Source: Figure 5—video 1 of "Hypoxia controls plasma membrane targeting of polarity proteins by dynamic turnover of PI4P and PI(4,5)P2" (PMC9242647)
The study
The authors film epithelial cells in living Drosophila ovaries, and cultured human cells, while oxygen or ATP is lowered and then restored. They study the membrane lipids PI4P and PI(4,5)P2 (PIP2), the kinases that make PI4P, and proteins that bind the plasma membrane by charge.

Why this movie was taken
Rbo is the fly homologue of EFR3, a protein needed in other organisms to bring the kinase PI4KIIIα to the plasma membrane. Follicle epithelial cells of a dissected ovary were imaged by confocal microscopy in a gas chamber flushed with 0.5% O2 (hypoxia), then normal air (reoxygenation). Left, green: Rbo::GFP. Right, magenta: PLC-PH::RFP, a PIP2 sensor, same field. The clock is read as h:min:s and runs from 00:00:00 to 01:53:20. The matching figure gives about 105 min hypoxia and 550 s reoxygenation; the gas switch is not labelled in the two frames seen, and the clock's change from white to blue is unexplained. No scale bar is visible.

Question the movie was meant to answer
Where are Rbo and the PIP2 sensor in the cells during hypoxia and reoxygenation, and does either distribution change?

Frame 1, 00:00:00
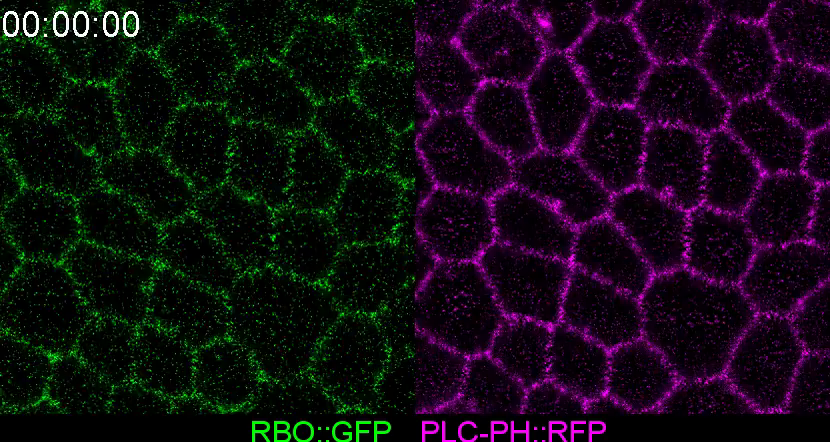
These follicle cells form the single-layered epithelium that encloses the fly's germline, and they appear to start with PIP2 supply intact: the PLC-PH sensor traces a nearly continuous line around each polygonal cell, while the interiors stay dark. PLC-PH binds the PIP2 headgroup, so this pattern means that the inner leaflet of the lateral membranes holds enough PIP2 to keep most of the sensor out of the cytosol. Each border is two apposed membranes, which are not resolved here.

Rbo lies along the same borders, though its signal is weaker and more broken. The scattered specks inside cells are sparse enough to be largely detector noise, so a small cytosolic pool cannot be judged. In other organisms, EFR3 is anchored to the membrane by palmitoylation and recruits PI4KIIIα through TTC7. The kinase spends ATP to make PI4P, which PIP5-kinases convert to PIP2, again using ATP, while phosphatases and phospholipase C continually remove these lipids.

Hypoxia should lower ATP and starve this cycle. The test is whether Rbo leaves the membrane along with the PIP2 sensor, which would take away the kinase's anchor, or stays behind, and whether air reverses any change. At clock zero, both are at the membrane.

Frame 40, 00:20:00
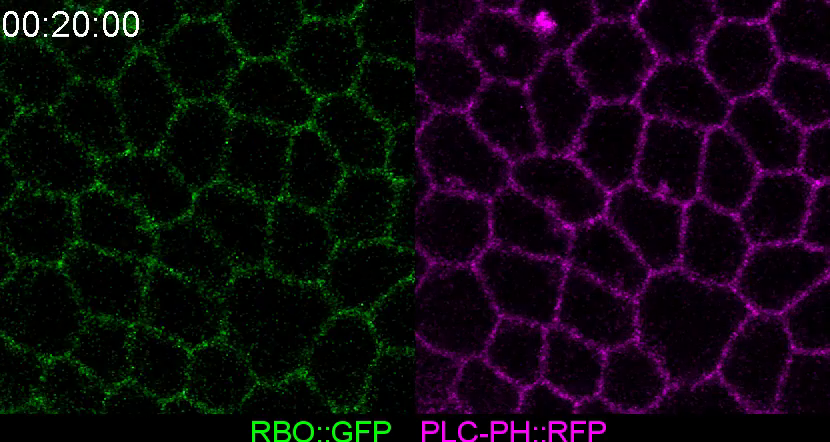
The follicle cells still hold both proteins at the plasma membrane after 20 minutes. If low-oxygen gas has been flowing since clock zero, as the figure's timing suggests, PIP2 synthesis is probably still keeping up with its removal. Had PIP2 run low, the PLC-PH sensor would have been released and filled the cytosol, but cell interiors stay dark and the borders remain continuous. The borders dim slightly with no matching cytosolic rise, which fits bleaching or focus better than lipid loss.

Rbo also keeps to the cell outlines, so the presumed anchor for PI4KIIIα is still in place. The specks inside cells fade in both channels, supporting the earlier view that they were mostly noise.

This delay is plausible because oxygen must first fall in the tissue, and glycolysis and stored high-energy phosphate can then buffer ATP; neither is measured here. One sensor-rich clump near a cell border becomes larger within about seven minutes and then persists, perhaps folded or internalised membrane, or a focus shift; it is too local to indicate a tissue-wide response.

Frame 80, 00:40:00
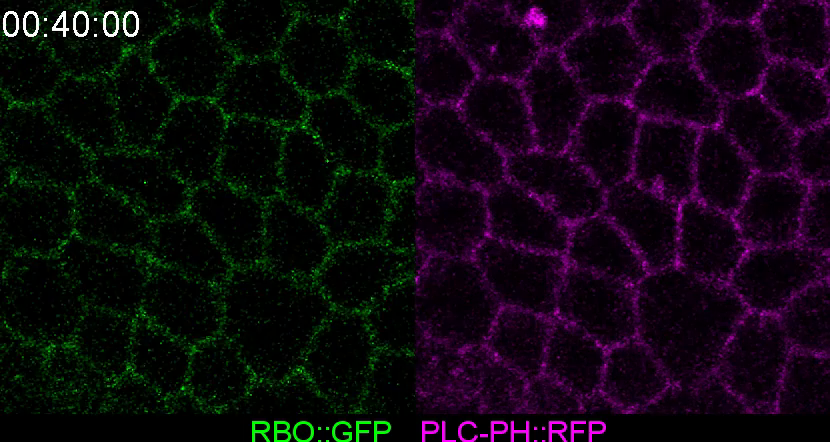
The follicle cells begin to lose PIP2 sensor from their lateral membranes, earlier and more gradually than the outlines suggest. The borders look continuous until well past 30 minutes, but border-to-interior PLC-PH contrast starts slipping by about 25 minutes and falls to roughly half its 20-minute value by 40. Over that time border signal drops about a quarter and the interiors brighten by about 40%, while total signal hardly changes. Bleaching cannot do that; sensor is moving from membrane to cytosol, as expected if falling ATP lets PIP2 removal outpace synthesis. Most sensor is still at the membrane.

At one edge of the field both proteins turn hazy together late on, probably because the optical plane grazes the cell surface there.

Rbo still follows the borders: it dims by only about a tenth and its interiors stay dark through 37 minutes. The sensor's release therefore begins while Rbo remains in place, so loss of the presumed PI4KIIIα anchor is unlikely to start it. Kinase position and activity are not visible here.

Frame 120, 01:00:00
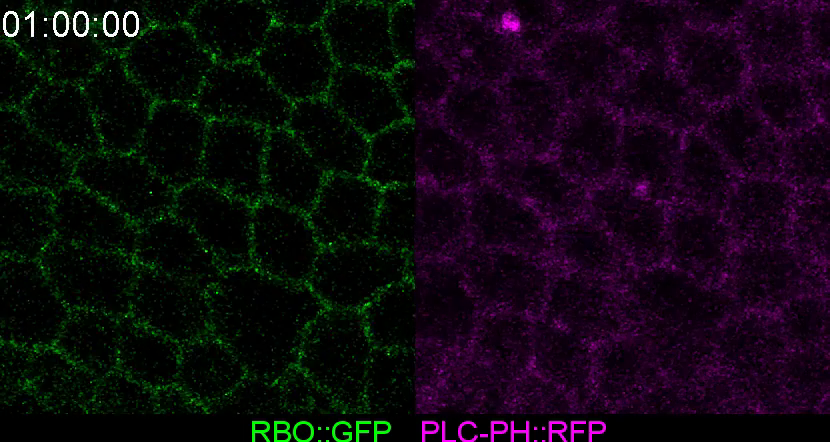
The follicle cells have now lost much of the PIP2 sensor from their lateral membranes, continuing the gradual release already under way at 40 minutes. PLC-PH borders thin steadily, turn broken and grainy by 50 to 56 minutes, and by one hour are faint remnants in a haze filling the cytoplasm around darker, rounded centres, probably nuclei; the border's excess over cytoplasm is about a third of its 20-minute value. Bleaching cannot explain the interior gain, and defocus is unlikely because Rbo outlines the same cells about as sharply as before.

The likely cause is falling ATP, which slows PIP2 synthesis while phosphatases and phospholipase C continue removing it. PLC-PH also binds soluble IP3, so phospholipase C activation could help pull it off the membrane; this movie cannot separate the two.

Rbo's persistence means the sensor's release does not require loss of this presumed PI4KIIIα anchor, and Rbo does not visibly depend on normal PIP2 levels. A few sensor-rich clumps remain, perhaps trapped membrane or aggregated sensor.

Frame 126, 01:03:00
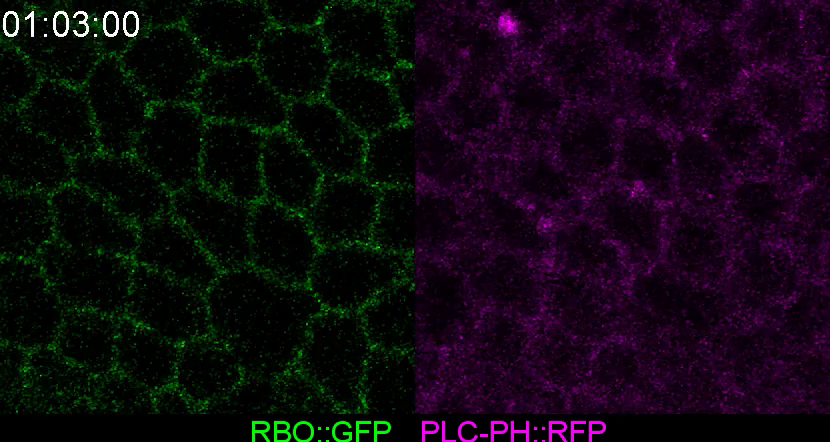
The follicle cells go on losing the PIP2 sensor from their lateral membranes, but over these three minutes the further loss is small. PLC-PH contrast between border and cytoplasm slips a little further each minute, leaving only short border stretches by 01:03; nothing suggests that PIP2 recovers, even briefly. The released sensor still surrounds darker, rounded centres, so it is largely kept out of the nuclei so far.

Little contrast now remains between membrane and cytoplasm, so the sensor is becoming a poor gauge of any further PIP2 loss, and faint borders do not show that PIP2 is gone.

Rbo still draws the complete cell network, a little grainier at the end. The two proteins therefore remain clearly separated in behaviour: the presumed anchor stays while the sensor disperses. A second small sensor clump stands out by 01:02, where the same border was already thickened in the first minutes, so it is probably a persistent deposit exposed as its surroundings fade rather than a new structure.

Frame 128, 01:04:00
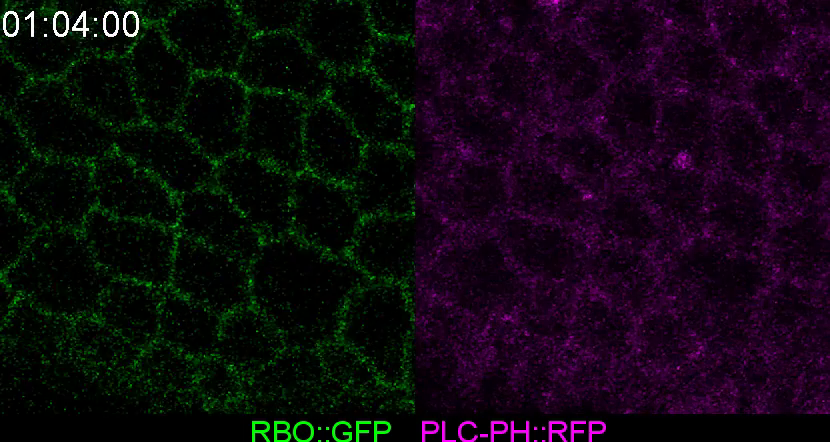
The follicle cells keep the same molecular state through this minute: Rbo stays at the plasma membrane, while the PIP2 sensor remains mostly in the cytoplasm, with only short traces of border and darker, probably nuclear, centres. PIP2 synthesis has therefore probably not recovered, although the sensor has too little membrane contrast left to show whether PIP2 is still falling.

What changes is the position of the epithelium, which shifts by roughly half a cell or more as one sheet. Neighbouring cells keep their shapes and contacts, so this is neither cell migration nor rearrangement. Sample drift, a stage adjustment or a twitch of the muscle sheath around the ovariole could each move it.

The sensor clumps travel with the cells, so they belong to the tissue, though their nature is still open. Both proteins turn hazy along the newly exposed edge, where the curved epithelium probably leaves the focal plane; that haze is not evidence that Rbo is being released.

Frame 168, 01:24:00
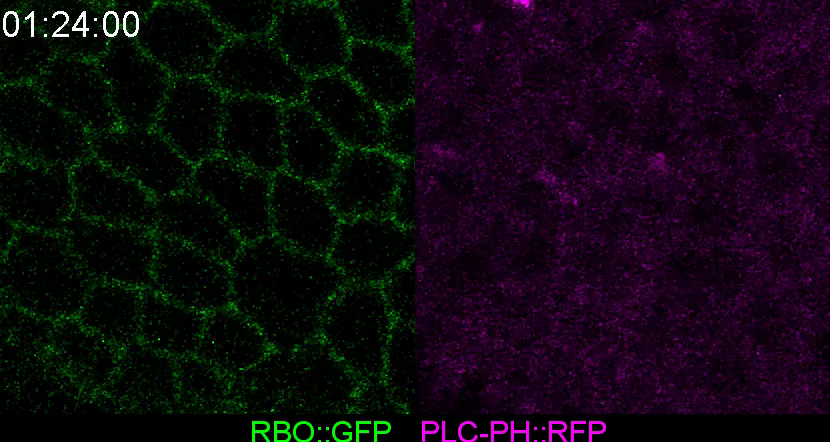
The follicle cells lose the last clear traces of PIP2 sensor from their lateral membranes: faint PLC-PH outlines persist to about 01:10, then merge into a nearly even haze by 01:14 to 01:17, with no recovery by 01:24. PIP2 synthesis has therefore probably stayed behind its removal, although the sensor now sits near its floor and cannot show whether some PIP2 remains.

The darker centres also become harder to distinguish. Their signal rises from about 70% to more than 80% of the cytoplasm's while total sensor signal stays almost constant, so bleaching is not the reason. Released sensor is probably seeping slowly into the nuclei, although blur from above and below the plane could contribute.

Rbo still outlines every cell, with dark interiors, so the presumed PI4KIIIα anchor outlasts at least 20 more minutes of sensor dispersal. Its outlines partly re-emerge along the formerly hazy edge as the sheet shifts, supporting the focal-plane explanation. The inner sensor clumps fluctuate in brightness but persist.

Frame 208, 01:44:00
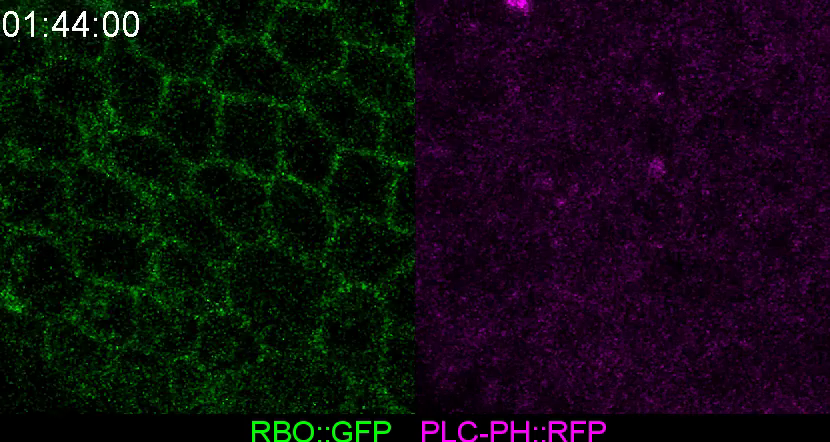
The follicle cells keep PIP2 sensor and Rbo apart for most of this interval: PLC-PH stays dispersed with no membrane recovery, so PIP2 synthesis is probably still outpaced by removal, while Rbo outlines the cells unchanged through 01:42. The sensor's darker centres are now faint, holding nearly nine-tenths of the cytoplasmic signal, as expected if sensor has slowly entered the nuclei.

Then, between 01:42 and 01:44, signal in the Rbo::GFP channel jumps by about two-thirds. The gain is similar in every part of the sheet and is added about equally to borders, cytoplasm and nuclear regions; a few patches toward one side brighten more. Rbo's border excess over cytoplasm does not fall, so this is not Rbo leaving the membrane, and a tilted focal plane would not affect the whole sheet alike. Companion movies of this study show a smaller field-wide rise in the GFP channel as air returns. Oxidised mitochondrial flavins, which fluoresce in this range and dim in hypoxia (PMC6125806), could contribute, so oxygen may already be reaching the tissue; that is a guess.

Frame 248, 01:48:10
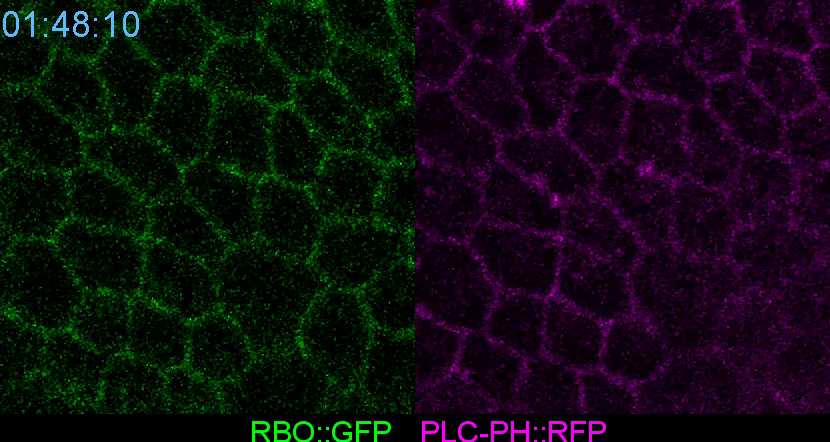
The follicle cells are rapidly rebuilding PIP2 at their plasma membranes, probably because returning oxygen restores ATP for the lipid kinases. PLC-PH is still dispersed at 01:45:20, begins to redraw a few neighbouring borders by 01:45:40, and outlines most of the sheet by 01:48:10 as those cells' interiors darken. Sensor has thus moved from cytosol to membrane within minutes, whereas its loss took far longer. The clock's colour change at 01:45:00 probably marks the switch to air. Falling IP3 could also help free sensor to rebind.

Recovery is not synchronous: one group of cells remains hazy although Rbo outlines some of them, so focus alone cannot explain the lag. Local oxygen supply or ATP recovery may differ.

Rbo stays at the borders throughout, so a retained anchor could let PI4KIIIα resume work quickly, but the kinase itself is unseen. The field-wide haze that appeared in the GFP channel by 01:44 eases slightly and Rbo's outlines look cleaner, yet cell interiors stay about twice as bright as late in hypoxia. The added signal has thus mostly persisted, which argues against a passing focus change.

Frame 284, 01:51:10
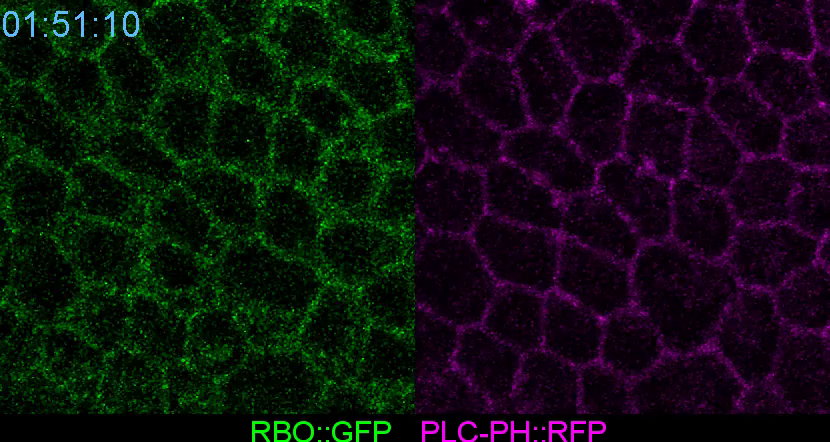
The follicle cells complete PIP2 sensor recovery across the sheet. The lagging group regains its outlines progressively, with its farthest cells still hazy at 01:49:40 but outlined by about 01:50:40, and PLC-PH interiors darken as borders sharpen. The lag was therefore a delay of a few minutes, not a failure to resume PIP2 synthesis. The spatial order of recovery suggests a gradient in oxygen or ATP, though neither is measured.

The GFP channel now rises a second time: from about 01:49 both the Rbo borders and the cytoplasm brighten, and by 01:51:10 signal fills much of the cytoplasm around darker, probably nuclear, centres. PLC-PH outlines of the same cells stay crisp, so a grazing focal plane is a poor explanation. The borders' excess over cytoplasm does not fall, so the cytoplasmic signal is extra rather than Rbo withdrawn from the membrane. GFP needs oxygen to mature (PMC3439463), so newly fluorescent Rbo::GFP could brighten both places, and reoxidised flavins could add cytoplasmic signal; the movie cannot separate them. Whatever its source, it does not prevent PIP2 recovery.

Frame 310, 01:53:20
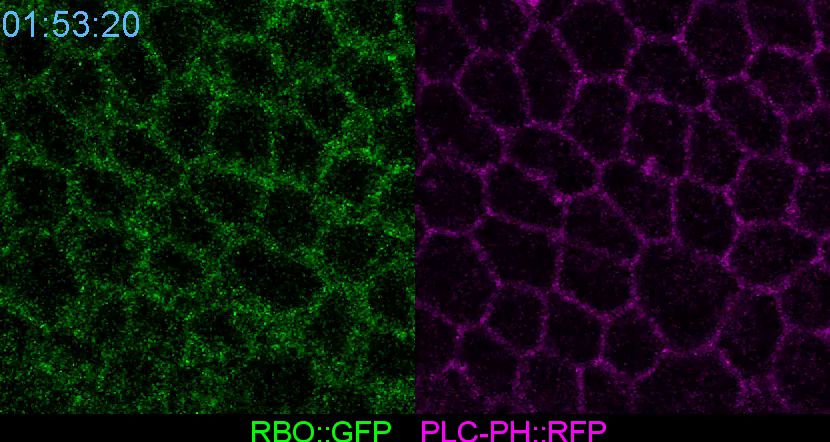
The follicle cells have settled close to a steady, partly recovered PIP2 state: PLC-PH keeps continuous outlines around nearly every cell, including the formerly lagging group, and the interiors stay fairly dark. After the steep rise of the preceding minutes the sensor's contrast climbs only slowly, as expected if ATP-fuelled PIP2 synthesis nearly balances removal again. Border-to-interior contrast is still only about half that of the first ten minutes, so the sensor distribution is not fully back.

Rbo keeps its new pattern, with a cytoplasmic haze around dark, probably nuclear, centres; the total levels off after about 01:52. Borders are slightly harder to pick out because the cytoplasm is brighter, not because their own signal falls. PLC-PH borders stay sharp, so defocus is unlikely. The cells began with dark interiors, which makes simple flavin reoxidation less convincing unless it overshoots; GFP that matures once oxygen returns remains possible.

Overall, Rbo stayed at the membrane while the PIP2 sensor dispersed in hypoxia, so its loss does not explain that dispersal. Whether PI4KIIIα itself moved is not shown.

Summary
Follicle cells keep PIP2 in their plasma membranes by continual, ATP-consuming synthesis that offsets removal. Rbo, the fly EFR3, presumably provides the membrane anchor for PI4KIIIα, an early kinase in this pathway. At clock zero, both Rbo and the PLC-PH sensor outlined the cells. The sensor began moving from membrane to cytosol by about 25 minutes, had lost roughly half of its membrane excess by 40–45, and was mostly cytoplasmic by 01:00. Its last clear outlines disappeared between about 01:10 and 01:17, while some sensor probably seeped into the nuclei. Falling ATP probably let removal outpace synthesis, although IP3 competition could contribute. Rbo kept outlining the cells throughout this loss.

Soon after the clock changed colour at 01:45:00, probably marking the switch to air, PLC-PH returned to the membrane: first in a few cells at 01:45:40, across most of the sheet by 01:48:10, and in the lagging group by about 01:50:40. Its border-to-interior contrast ended at about half the early value. The Rbo::GFP channel brightened in two steps: across the whole sheet between 01:42 and 01:44, just before the clock change, and again from about 01:49, when signal filled the cytoplasm around probable nuclei. Rbo's border signal did not fall in either step.

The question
The movie answers this well for hypoxia and mostly for reoxygenation. In hypoxia, the PIP2 sensor leaves the membrane while Rbo stays, as comparing 00:00:00 with 01:00:00 and 01:04:00 shows. Rbo loss therefore does not explain sensor dispersal. In air, the sensor returns to the membrane (01:48:10, 01:53:20). Rbo still marks borders at both times; by 01:53:20 they stand out less only because the cytoplasm is brighter, from a source that is unresolved. ATP, PI4KIIIα and absolute PIP2 are not shown, and this is one field without a normoxic control.

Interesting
1. The GFP channel brightens around the return of air without loss of Rbo from borders. The first rise is field-wide and reaches nuclear regions too; two companion movies with other GFP-tagged sensors show a smaller rise near their clock change, before their sensors return. It could be an oxygen-linked signal such as flavin autofluorescence, with air arriving slightly before the clock marks it. The second rise is cytoplasmic and has no counterpart in those two movies; maturing Rbo::GFP is one candidate. I am confident of both rises, not of their causes. Untagged tissue and an oxygen-independent tag on Rbo would separate these.

2. PIP2 sensor recovery advances across the sheet, with cells reaching half-recovery over about three minutes. A similar front crosses the sheet in companion movies, so it is not peculiar to this sample. It could reflect uneven oxygen delivery or uneven ATP recovery. The lag is convincing, since Rbo outlined some lagging cells; the cause is a guess. Oxygen and ATP reporters imaged with PLC-PH, with gas flow reversed, would test it.

3. The sensor takes over 20 minutes to begin leaving and about an hour more to disperse, then returns within minutes of the probable gas switch. Energy reserves may delay loss, and retained Rbo may let synthesis restart quickly. The asymmetry is clear; the cause is tentative. In a companion movie, cells depleted of Rbo regain the PIP2 sensor at their membranes later than neighbouring cells, which fits a role for Rbo in restart. Blocking glycolysis while imaging ATP would test the first idea.

